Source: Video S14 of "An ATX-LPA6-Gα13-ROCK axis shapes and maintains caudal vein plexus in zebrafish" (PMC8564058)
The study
The authors use mutants and drugs to test what lysophosphatidic acid (LPA), its producing enzyme autotaxin and its receptors do in the caudal vein plexus (CVP), a network of interconnected veins in the embryonic zebrafish tail.

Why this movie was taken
To see what acute LPA receptor stimulation does to a plexus that has already formed. A wild-type embryo at 36 h post fertilization, mounted in agarose, was injected near the heart with 1 nl of 0.1% BSA/PBS containing 1 mM OMPT (a stable LPA analog and LPA6 agonist) and 0.2% Evans blue, a fluorescent dye marking where the injected solution has gone. White is presumably endothelial EGFP (fli1:EGFP) and red Evans blue; the frames carry no labels. Confocal, single panel, apparently a side view; from dorsal to ventral the paper lists intersegmental vessels, caudal aorta and CVP. Stated timing is every 20 s for 5 min, but the file has more distinct frames than that gives, so the interval is uncertain. No clock or scale bar.

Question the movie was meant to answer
Does the shape or size of the tail vessels change after the injection, and if so where and when relative to the dye?

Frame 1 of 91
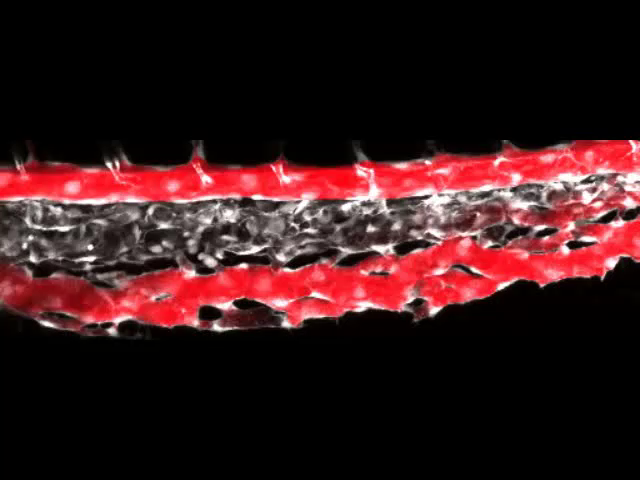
The caudal vein plexus collects blood returning through the tail. The heart drives blood out along the caudal aorta, it turns back near the tail tip, and it drains toward the heart through these interconnected veins. At 36 h the vein walls are mainly a single thin endothelial layer with little mural support, so lumen shape depends on blood pressure, on endothelial junctions and tension, and on the tissue islands between channels. LPA receptors act through G proteins; in other endothelia, LPA6 signals through G12/13 and Rho to raise actomyosin contractility. The injection therefore tests whether a sudden LPA signal can reshape veins that have already formed.

Circulation has already carried the Evans blue into the tail: it fills the aorta and the broad ventral vein, so OMPT has presumably arrived too and this is not a pre-exposure baseline. The ventral channel is wide and open, interrupted by unlabelled islands edged with EGFP-positive endothelium. Between aorta and vein, a meshwork of EGFP-positive cells contains little dye over much of its length, with more toward one end, so those spaces are probably poorly perfused or not yet connected lumens. Dye stays largely within vessel outlines, arguing against gross leakage. Whether any vessel has already narrowed cannot be judged from one frame.

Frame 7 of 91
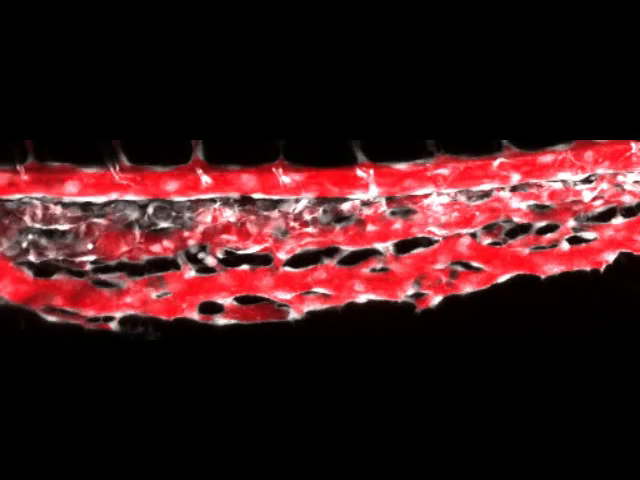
The injected solution now perfuses most of the plexus. Evans blue has spread through the dorsal meshwork, densest toward the tapering, presumably caudal, end and still patchy toward the other, while the last dim stretch of the ventral vein has filled. That gradient fits blood turning back near the tail tip and draining headward, with narrow dorsal channels filling later than the wide ventral path. It corrects my earlier guess: most of these spaces are connected lumens that the dye had not yet reached. OMPT has presumably followed, exposing much more endothelium.

The veins have also begun to narrow. All of this occurs in one step right after the first frame; the later frames repeat that time point. In that step the ventral wall moves toward the aorta along the whole visible tail while the larger islands hardly shift, so the main vein loses roughly a tenth to a sixth of its mid-tail depth, and some unlabelled islands open wider. The aorta's ventral border rises much less, by about 2 of 30 or so parts of its width. This could be early venous contraction, but a brief pressure drop after the injection or a small change in focus could add to it. The channels remain open, with no obvious dye leakage.

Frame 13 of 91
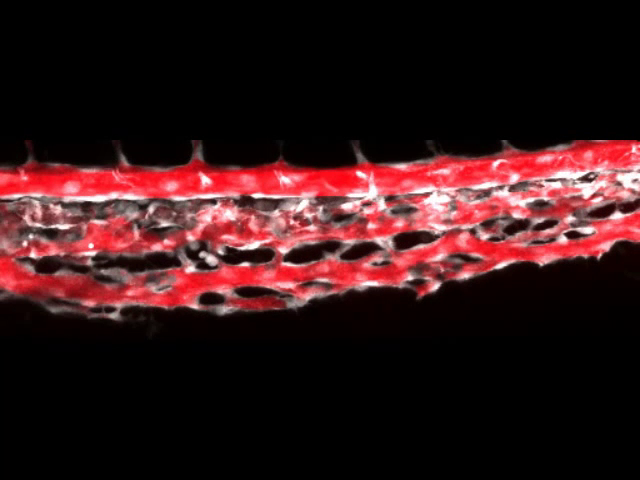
The caudal vein plexus is now narrowing clearly, in the largest step so far, and the response is mainly venous. The ventral wall of the main venous channel has moved well toward the aorta, leaving its mid-tail depth about a quarter to a third below that of the first frame. The unlabelled islands look rounder and taller, and their EGFP-positive borders broader, as if endothelium were drawing in around them. The aorta keeps its width in this step and the intersegmental vessels stay in place, so tissue drift, left open earlier, is now unlikely.

Evans blue dims in the veins but not visibly in the aorta, where it is close to the top of the display range; shallower lumens could explain the venous loss better than simple dilution. Nearly all the dye stays inside the vessels, but the islands between them have gained a faint haze.

The change comes in one step, then holds; six frames repeat each time point, matching 20 s sampling. That speed suits receptor-driven Rho–actomyosin contraction, probably through LPA6, rather than new gene expression. Falling venous pressure from weaker heart output could also deflate these thin-walled veins, and this movie alone cannot exclude it.

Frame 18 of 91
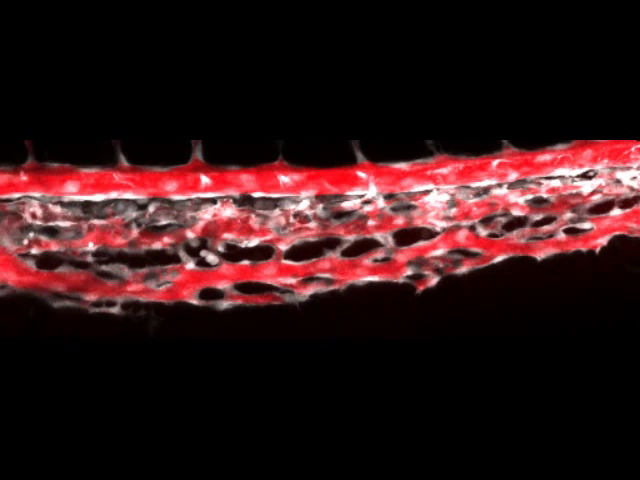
The plexus goes on contracting, and the narrowing now reaches past the ventral vein into the dorsal meshwork. The ventral wall moves a further step toward the aorta along the whole visible tail, less than half the size of the last one. The row of tissue islands moves the same way with little change in size, so the channels between the islands and the aorta are being squeezed along with the ventral lumen. The dorsal channels away from the tapering end lose some Evans blue, which suggests that these narrow veins are emptying as they shrink.

The aorta keeps its dye and has lost only about a tenth of its mid-tail width since the first frame, so the response is mainly venous. The vehicle-injected sister embryo also narrows at this point, by about a tenth of its plexus depth; injection itself may therefore contribute here, but the loss in this embryo is already about twice as large. Endothelial Rho–actomyosin contraction remains a likely cause of the excess.

A dye haze is building inside the islands, while the space outside the embryo stays almost dark, so a slow, diffuse escape of dye into the tissue between the channels is possible. The change is again a single step, followed by a hold.

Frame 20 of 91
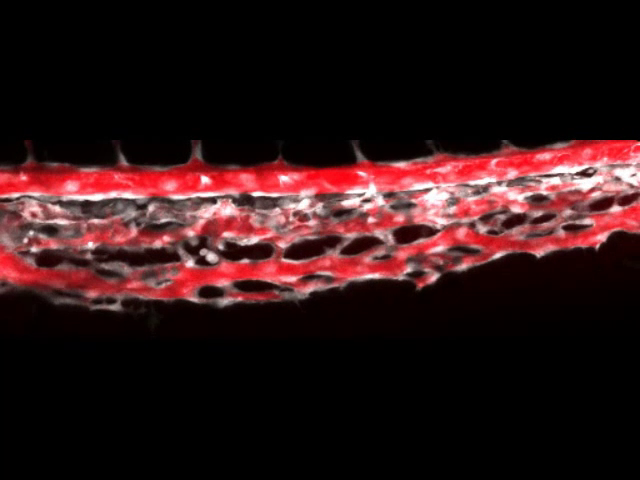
The plexus makes another, smaller contraction step, now most evident toward the tapering end of the tail. There the ventral wall, tissue islands and dorsal meshwork all shift toward the aorta by a similar amount, and some small islands flatten. In mid-tail the ventral wall moves slightly further than the islands, so the main vein still loses a little depth.

Shared movement could mean that tension spreads through endothelial junctions across the network, compressing the narrow dorsal spaces. But the aorta's ventral border at this end also rises, and the aorta itself becomes slightly narrower there while its mid-tail diameter holds, so local pulling on the aorta, a lower aortic pressure or slight tail bending may contribute. The aorta is therefore less affected than the veins rather than spared.

The main veins stay open and filled with dye, so the plexus is reshaping without closing. A progressive decline over successive samples suits sustained Rho–actomyosin tension, probably through LPA6, though gradual venous deflation would look similar.

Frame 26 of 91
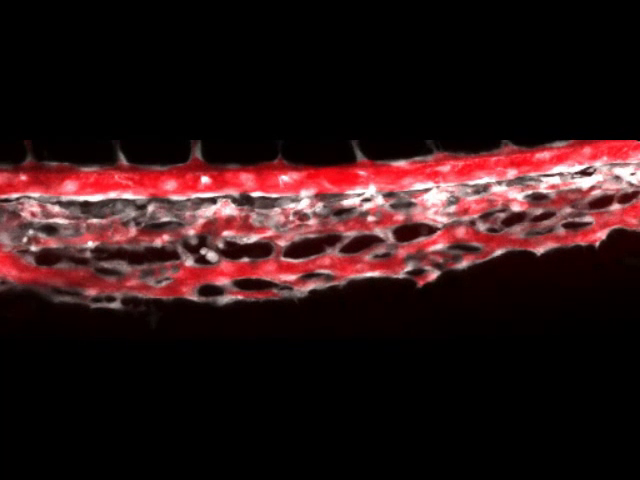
The plexus keeps contracting, but the response is slowing: this step, again abrupt after a hold, moves the ventral wall and the row of tissue islands only slightly toward the aorta. The islands keep nearly the same outlines and spacing, so the endothelial network seems to be drawing in as a connected sheet rather than by pinching at individual channels. The main ventral vein loses little further width, yet its Evans blue dims, as does that of the dorsal meshwork, while the aorta stays broad and mostly bright. The veins therefore probably hold a thinner layer of blood through their depth, although dye dilution could contribute.

Smaller steps would be expected if Rho–actomyosin tension were approaching balance with the remaining blood pressure and the resistance of the compressed islands. Passive deflation would slow in much the same way. However, the vehicle-injected embryo has by this time, about 100 s, regained roughly half of its smaller loss, whereas these veins are still narrowing, so injection alone does not explain the response. The main veins remain open. The dye haze in the islands has grown to about three times its starting level, as a slow leak through the squeezed endothelium would produce; overlying dye out of focus could also add to it.

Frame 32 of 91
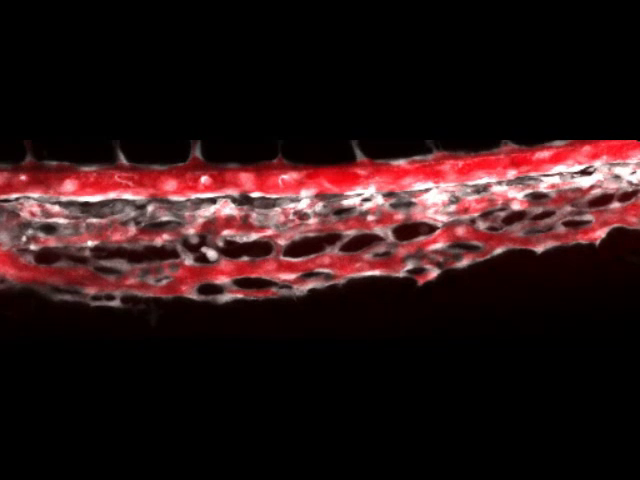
The plexus is nearly holding its narrowed shape. The ventral wall and the larger tissue islands shift toward the aorta only slightly, and the main veins stay open and perfused. The response is therefore probably nearing a balance between endothelial tension, remaining blood pressure and the resistance of the compressed tissue, although a deflating vein would settle in the same way.

The clearer change is in the Evans blue: after a hold, it dims in the ventral vein, the dorsal channels and, this time, much of the aorta, most obviously away from the tapering end. Aortic diameter barely changes, so this part of the dimming probably reflects dilution, clearance or bleaching rather than thinner lumens. That weakens my earlier use of venous dye loss as a sign of narrowing; wall and island positions are the better evidence. No local halo surrounds any one vein, but the diffuse haze in the islands does not fade with the dye in the vessels, as expected if some dye has passed into the tissue. In cultured endothelium LPA raises permeability through LPA6 [PMC4657331], so a modest loss of barrier is plausible, though unproven here.

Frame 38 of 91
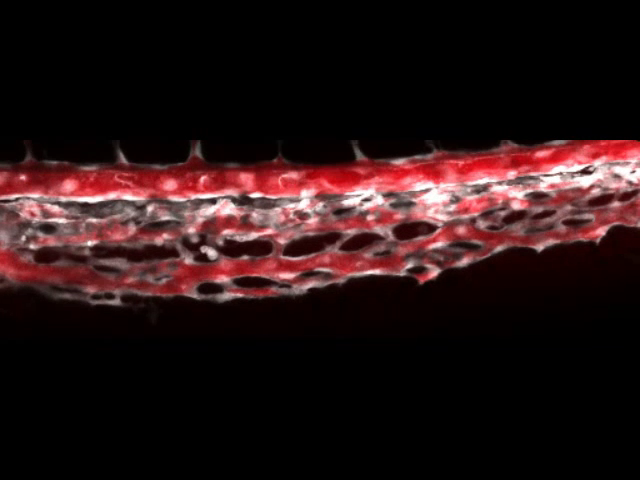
The plexus is close to a plateau and stays narrowed, with no sign of re-expanding. After another hold, one step moves the ventral wall and neighbouring tissue islands only very slightly toward the aorta. The islands largely keep their outlines, apart from small, faint ones within and beside the ventral vein that become harder to resolve, perhaps as they shift relative to the imaged plane. The main veins remain continuous and filled with dye.

Evans blue dims again, in the aorta as well as the veins, although the aorta keeps its diameter. That supports dilution, clearance or bleaching as the main cause, rather than further venous emptying.

The persistence of the narrowing suits sustained endothelial Rho–actomyosin tension, probably through LPA6, now nearly balanced by blood pressure and tissue resistance. The vehicle-injected embryo narrows less and has already regained part of its loss by this time, which ties the persistence to OMPT. Low venous pressure caused by OMPT itself, for example through the heart, would still look the same, so a measure of flow is needed. No local dye halo appears, and the faint haze in the islands is unchanged.

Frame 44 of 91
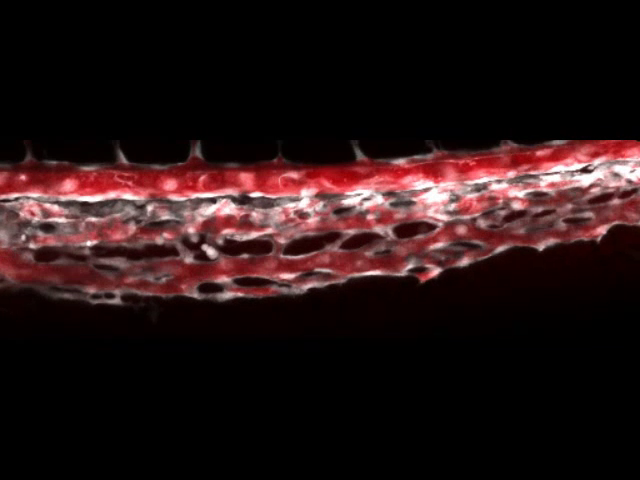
The plexus has reached a near-plateau: the veins stay narrowed but do not close or re-open. In the single step of this interval, the ventral wall and most tissue islands hold their positions to within a very slight shift. Rounded EGFP-bright spots along the vessels, probably endothelial nuclei, also stay in place, so endothelial cells are not visibly rearranging along the channels. This suits a contracted network whose tension is now balanced by blood pressure and the tissue between its channels, though veins settled at a low pressure would also hold still.

Evans blue dims again, mainly in the mid-tail ventral vein and in the aorta toward the tapering end, while the dorsal meshwork hardly changes and the venous outlines stay put. Dilution, clearance or bleaching could account for much of this. Bleaching alone should dim the meshwork too, so the difference suggests that blood is being replaced in the through-channels faster than in the dorsal ones. The main channels remain continuous and dye-filled, with no local leak.

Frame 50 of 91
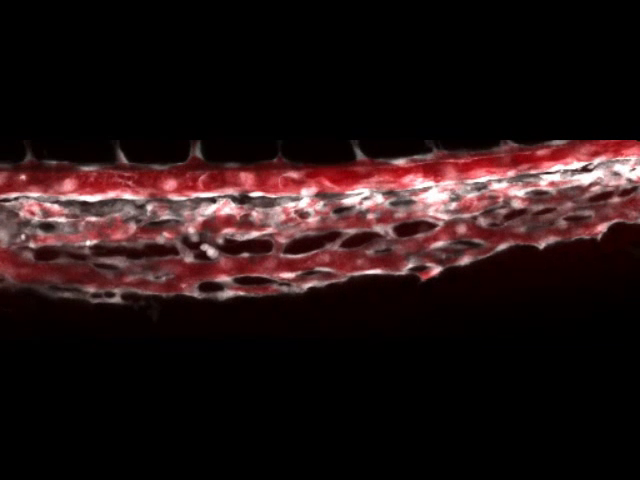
The plexus stays narrowed and is now almost still, so the fast contraction has given way to a sustained state. After another hold, the single step moves the ventral wall toward the aorta by a small amount, while the tissue islands and the EGFP-bright spots that are probably endothelial nuclei keep their arrangement. If samples are 20 s apart, three minutes have passed, most of the shape change having come early. That suits endothelial tension, probably driven by LPA6 through Rho–actomyosin, being maintained with little further build-up, but veins settled at low pressure would look the same.

Evans blue fades more in the aorta than in the ventral vein this time, without any matching change in aortic width. Less dye is therefore entering the tail, which favours dilution or clearance over further venous emptying. The main veins remain open and dye-filled. No local halo of dye appears, but the haze in the islands persists while the vessels fade, so the barrier cannot be called intact.

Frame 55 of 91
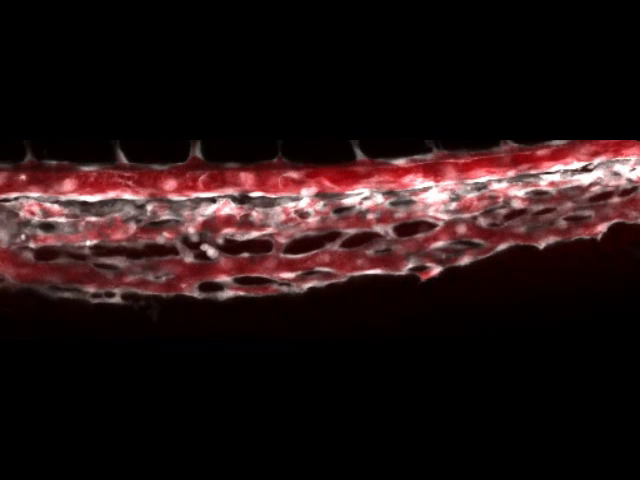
The plexus shows no visible change here: the ventral vein wall, tissue islands, EGFP-bright spots that are probably endothelial nuclei, and Evans blue in aorta and veins all match the previous frame. Even the fine dye texture inside the vessels is the same. In a perfused tail, moving blood would normally alter that texture between samples, so this is most likely one time point repeated, as in the earlier holds.

The stillness therefore adds no evidence that the contraction has finished, that endothelial tension is balanced by blood pressure, or that flow has stopped. The narrowed but open, dye-filled veins remain as last described, and the choice between sustained LPA receptor-driven contraction and low venous pressure is unchanged. The next distinct sample will show whether the plateau persists or the veins begin to relax.

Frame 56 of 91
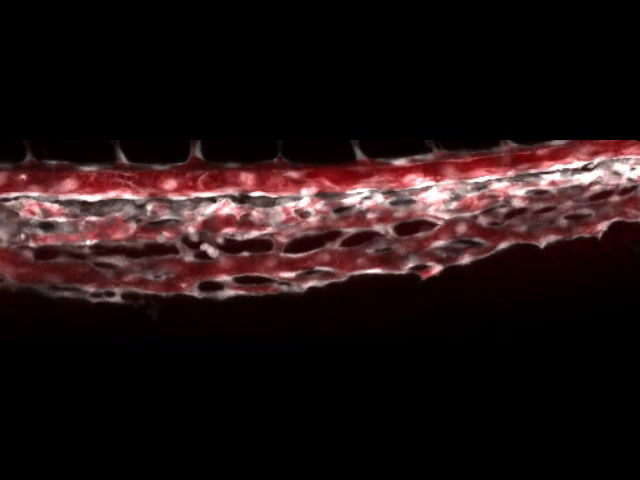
The plexus holds its narrowed state in what is now a genuinely new sample, so the previous repeat gives way to real evidence that the veins are not relaxing. The ventral wall, the tissue islands and the small slit within the ventral vein move toward the aorta by a barely detectable amount. The islands and the EGFP-bright spots, probably nuclei, otherwise keep their arrangement, so the endothelial network remains drawn in without cells visibly rearranging.

Evans blue dims in the aorta as well as the veins while aortic width stays the same. This again suits dilution, clearance or bleaching rather than further emptying. Because the veins do not re-open as the dye fades, the response may outlast the peak of injected solution, as expected if OMPT remains bound or Rho–actomyosin tension is self-maintaining. However, dye brightness may not track OMPT concentration, and persistently low venous pressure is still possible. The main veins stay open, with no local dye leak.

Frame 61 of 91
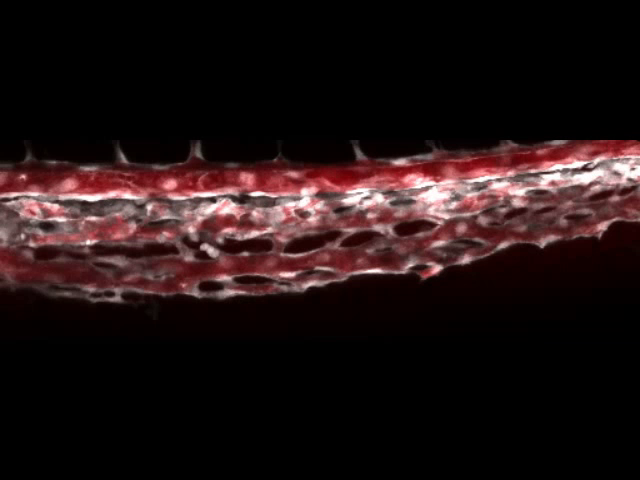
The plexus shows no visible change over this interval. The ventral wall, the tissue islands, the EGFP-bright spots and the fine dye texture in aorta and veins all match the previous frame; only a faint overall change in image texture appears at the end, so this is the same time point held, as in earlier repeats.

The stillness therefore adds nothing to the length of the plateau. The veins stand as last described, narrowed but open, in a plexus where most narrowing came early and the dye has gone on declining since. A response that outlasts the dye would fit the chemistry of OMPT: LPA is normally inactivated by lipid phosphatases, and this analog resists them [PMC4657331], so receptor signalling to Rho–actomyosin could continue. That is inference; contractility is not reported here, and sustained low venous pressure could also hold the veins narrow.

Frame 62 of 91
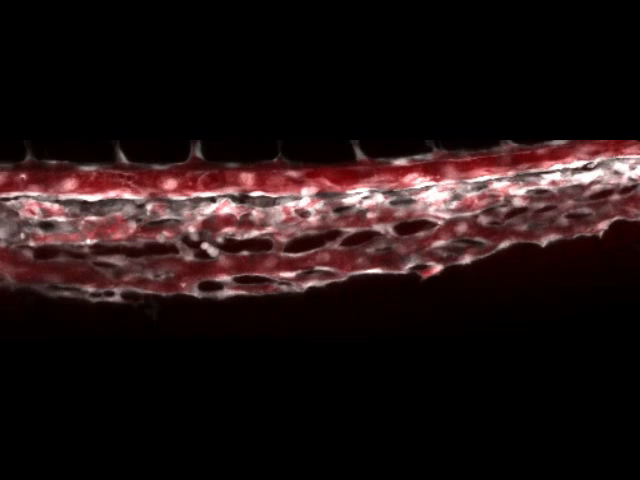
The plexus stays narrowed and, in this new sample, may still be tightening very slightly toward the tapering end. There the ventral wall and the islands beside it move toward the aorta together by a barely resolvable amount, and the aorta's ventral border moves about half as far. That could be slight further compression of the veins or a little bending of the tail, and the shift is near the limit of detection. Mid-tail walls and islands essentially hold.

The ventral wall here keeps its scalloped outline, with pointed EGFP-positive tips between concave stretches. The tips are probably anchor points or small sprouts, with the wall between them drawn inward. Both active endothelial tension and low pressure inside a tethered vein could make this shape, so it does not identify the cause.

Evans blue falls slightly in the ventral vein and also in the aorta, which keeps its width, so less dye is still arriving. The main veins remain open, with no local leak.

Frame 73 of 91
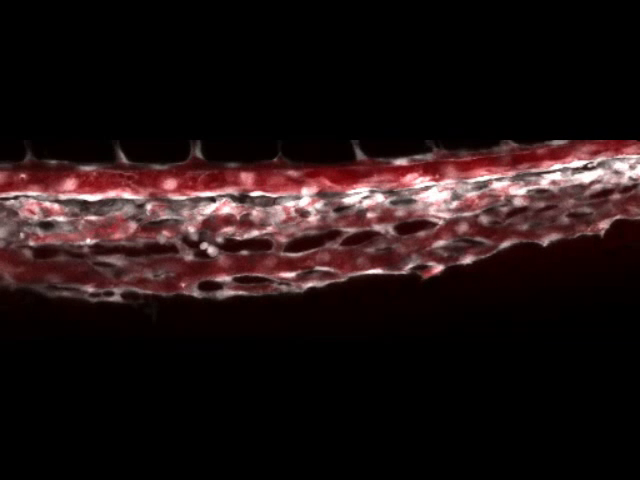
The plexus stays narrowed and no longer measurably reshapes across the one new sample in this interval. The ventral wall, with its pointed tips, and the larger tissue islands keep their positions to within the limit of detection. The slight tightening I suggested toward the tapering end therefore does not develop into a clear trend.

The change is in the circulation: the long decline of Evans blue stops. Aorta and ventral vein hold their dye or brighten marginally, so loss and supply are now about balanced in both. The dorsal meshwork stays comparatively bright beside the faded ventral vein. These pockets probably exchange blood slowly, perhaps because their connections have been squeezed, but flow is not measured and thicker lumens could look the same.

A stable wall suits maintained endothelial tension, probably through LPA6 and Rho–actomyosin, or veins settled at low pressure. The main veins remain open, and no local leak appears.

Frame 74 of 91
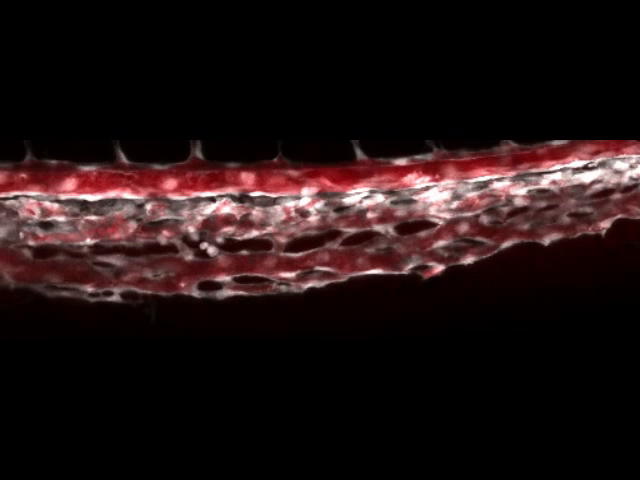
The plexus holds its contracted shape through another new sample. The ventral wall, the islands and the endothelial borders around the dorsal pockets stay in place within the limit of detection, so the veins are neither tightening further nor clearly relaxing. This extends the plateau and suits maintained endothelial tension, probably through LPA6 and Rho–actomyosin, though veins settled at low pressure would look the same.

Evans blue now rises: the aorta brightens by about a tenth to a fifth at unchanged width, and the mid-tail ventral vein brightens with it, while EGFP does not. Neither bleaching nor steady dilution can do that, so more dye is reaching the tail, through release from the injection site near the heart, uneven mixing or a stronger heartbeat. The dorsal pockets do not follow, consistent with slow exchange. The main veins remain open, with no local leak.

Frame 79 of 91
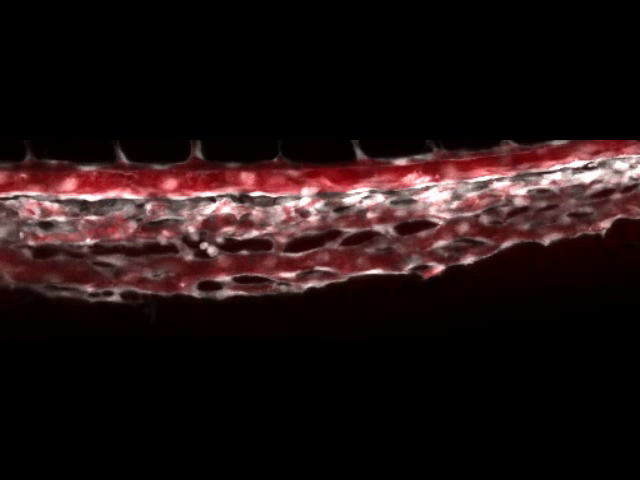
The plexus shows no visible change over this interval. The ventral wall, the tissue islands, the rounded EGFP-bright cells beside them and the Evans blue in both aorta and veins all match the previous frame. Even the fine dye texture inside the vessels is the same, so this is most likely the same time point held, as in earlier repeats.

The stillness therefore neither lengthens the plateau nor shows that blood flow has stopped. It also cannot test whether the rise of dye in the last new sample continues, so that remains a one-step observation. The veins stand as last described: narrowed but open and dye-filled, held either by endothelial tension, probably through LPA6 and Rho–actomyosin, or by low venous pressure.

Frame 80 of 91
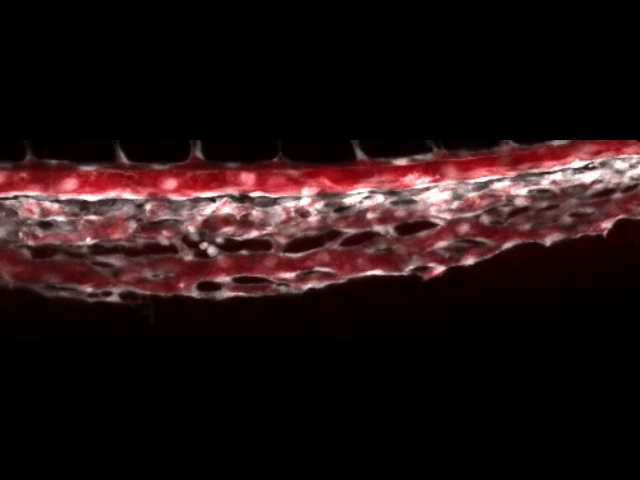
The plexus stays narrowed, but in this new sample the ventral wall moves for the first time clearly away from the aorta. The shift is tiny, only a few per cent of the earlier narrowing, yet it occurs along the whole visible tail while the aorta's ventral border hardly moves and the islands follow by less. The main vein is therefore beginning to refill slightly.

Evans blue brightens along most of the aorta, whose width barely changes, and by a similar proportion in the ventral vein, while the dorsal meshwork stays level. EGFP in the walls stays similar, so a general rise in image brightness is unlikely. This is the second rise in a row, and bleaching or steady dilution cannot explain it. More dye is reaching the tail and returning through the main vein, so some cardiac output persists and complete heart failure is unlikely as the cause of the narrowing, though reduced output could still lower venous pressure.

A wall that gives way a little as supply rises would fit either slightly higher venous pressure or slightly weaker endothelial tension. No local leak appears.

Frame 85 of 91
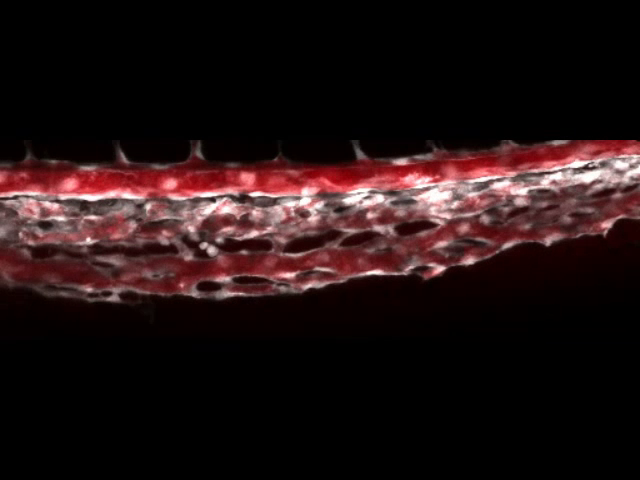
The plexus shows no visible change over this interval. The ventral wall, the tissue islands and the pair of rounded EGFP-bright cells lodged among them stay exactly where they were, and the Evans blue in aorta, veins and dorsal channels keeps the same brightness and fine texture. Blood moving through a perfused tail would normally rearrange that texture, so this is most likely one time point held, as in the earlier repeats.

The stillness therefore adds nothing to the length of the plateau and does not mean that flow has stopped. It also cannot show whether the brightening of aorta and ventral vein, or the first slight outward movement of the venous wall, continues. The veins stand as last described: strongly narrowed but open, held either by endothelial tension, probably through LPA6 and Rho–actomyosin, or by reduced venous pressure.

